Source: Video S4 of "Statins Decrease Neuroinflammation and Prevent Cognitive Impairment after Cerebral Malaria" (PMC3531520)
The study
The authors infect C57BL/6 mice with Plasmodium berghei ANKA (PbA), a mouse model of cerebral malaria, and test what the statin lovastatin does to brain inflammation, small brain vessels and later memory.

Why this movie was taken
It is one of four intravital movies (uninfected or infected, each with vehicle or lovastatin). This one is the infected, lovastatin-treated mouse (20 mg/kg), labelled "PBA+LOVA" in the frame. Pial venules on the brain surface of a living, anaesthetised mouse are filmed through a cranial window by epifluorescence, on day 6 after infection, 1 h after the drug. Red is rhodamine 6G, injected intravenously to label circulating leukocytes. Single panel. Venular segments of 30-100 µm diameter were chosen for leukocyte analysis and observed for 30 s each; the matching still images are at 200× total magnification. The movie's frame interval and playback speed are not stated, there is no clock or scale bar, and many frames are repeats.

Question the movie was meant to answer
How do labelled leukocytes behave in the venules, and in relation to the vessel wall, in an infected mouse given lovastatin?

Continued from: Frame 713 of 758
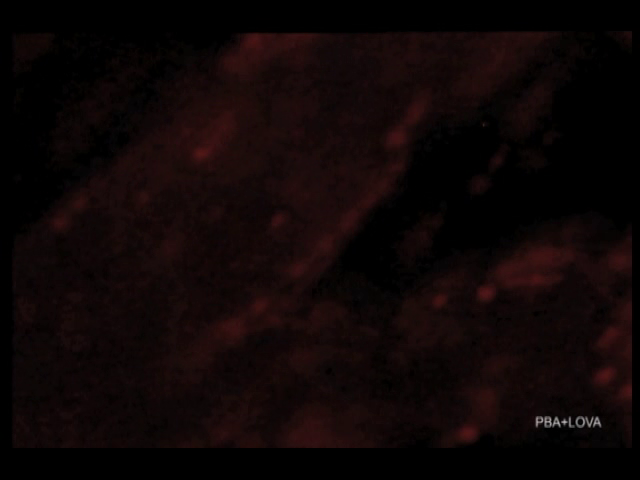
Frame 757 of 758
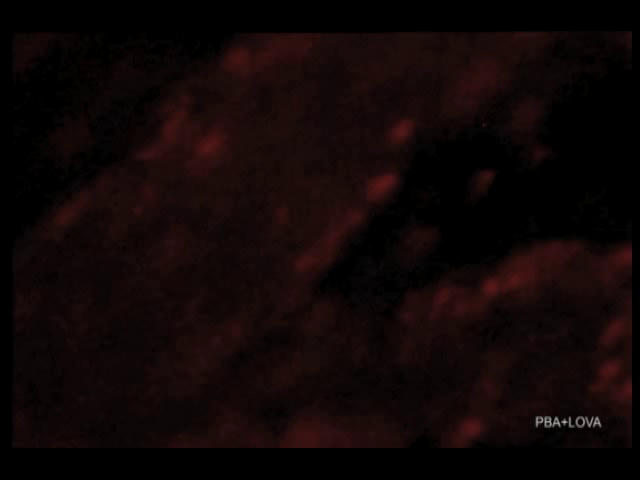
A fresh leukocyte is probably rolling along the broad venule's wedge margin while the older adherent cells stay put. The brain surface first smears along the diagonal again, carrying even the spots within the wedge, then only partly settles. Below the upper cell, a patch then brightens in the margin signal and condenses into a compact cell slightly farther toward the tip. Because its neighbours gain no comparable sharpness, refocusing is an unlikely full explanation, but one late step cannot show whether it will arrest.

On the opposite wall, a leukocyte separates from the upstream side of the brightest held cell and slips past on its wall side, stretched along the endothelium. The main held branch cell reappears with a partner upstream, perhaps another roller. The streaks beyond the tip have faded, through departure or blur.

At the end, durable adhesion and transient rolling still coexist. Lovastatin has not abolished either here one hour after dosing; whether it reduced them requires the vehicle movie.

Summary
Two pial venules drain past a wedge of tissue. Leukocytes reaching their walls probably roll on transient selectin tethers, while others hold firmly, as integrin binding to endothelial ICAM-1 and VCAM-1 would allow; the movie does not show these molecules. The file holds only about 80 distinct images, each repeated for roughly ten frames, and frames are the only clock.

From frames 1 to 49, a scattered set of leukocytes stays put while a few slide along both sides of the wedge. By frame 137 one clearly rolls along the branch toward the junction, and by frame 261 another rolls down the broad venule's opposite wall. Between about frames 281 and 319, a branch leukocyte passes a held cell, slows and stops a few cell diameters beyond it; it is still there at the end. Between about frames 319 and 395, the junction cell, held since frame 1, creeps about one cell diameter and is lost while other leukocytes stream past. After about frame 607, one of the two opposite-wall cells farther down fades for good as a roller meets it. The upper cell, the brightest opposite-wall cell and the main branch cells remain throughout. A late, compact cell below the upper cell has an unknown fate. Brain motion smears the field around frames 145-163, 549 and 713-757, so stretched shapes there are weak evidence of rolling.

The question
The movie answers this well for one mouse. With lovastatin, labelled leukocytes do three things at the wall: some adhere for the whole recording, others roll slowly past them, and a few change state. Frames 1, 137, 261, 549 and 757 show the lasting adherent cells; frames 137, 261, 319 and 415 best show rolling; frames 281 to 319, then 757, show one new arrest. Most of the broad venule's wall is not packed with cells. In the companion infected, vehicle-treated movie, the venule wall is studded with adherent leukocytes and small side vessels are crowded with them; in the uninfected, vehicle-treated movie few are seen. With area scaled to cell size, persistent spots are roughly half as dense in this broad venule as in the infected vehicle venule, but about as dense in the branch. That fits fewer adherent cells after lovastatin in the larger vessel. It cannot establish a drug effect, because each movie shows a single field and vessels, magnification and focus differ. Without a time base, neither rolling speed nor the 30 s adhesion criterion can be applied.

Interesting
First, one rolling leukocyte visibly arrests. Its steps shorten over frames 281 to 319, and it then holds its place for more than 400 frames while others pass. I am confident of the arrest, but not of the molecules. Lovastatin can inhibit LFA-1 directly [PMC4199473], so a surviving arrest may use residual LFA-1 or another integrin such as VLA-4. Timed imaging with LFA-1 or VLA-4 blockade, with and without lovastatin, would separate these.

Second, adhesion is reversible. The junction cell holds for some 290 frames, creeps, and is gone by frame 395, while neighbours stay; one opposite-wall cell probably follows after frame 607. I am fairly sure of the first loss and less sure of the second, because cells overlap. Collisions, shear, crawling or weakened LFA-1 could be responsible. Measuring the time adherent cells stay attached in vehicle and lovastatin mice, with flow recorded, would test whether the drug shortens it.

Third, labelled spots within the wedge persist from frames 1 to 757. They could be leukocytes in small vessels or perivascular cells. Cells that have left the blood seem less likely, because monocytes largely stayed within vessels in another imaging study of this model [PMC4102563]. Their identity is very uncertain. Two-photon imaging with a plasma dye and a perivascular macrophage marker (CD206) would locate them.

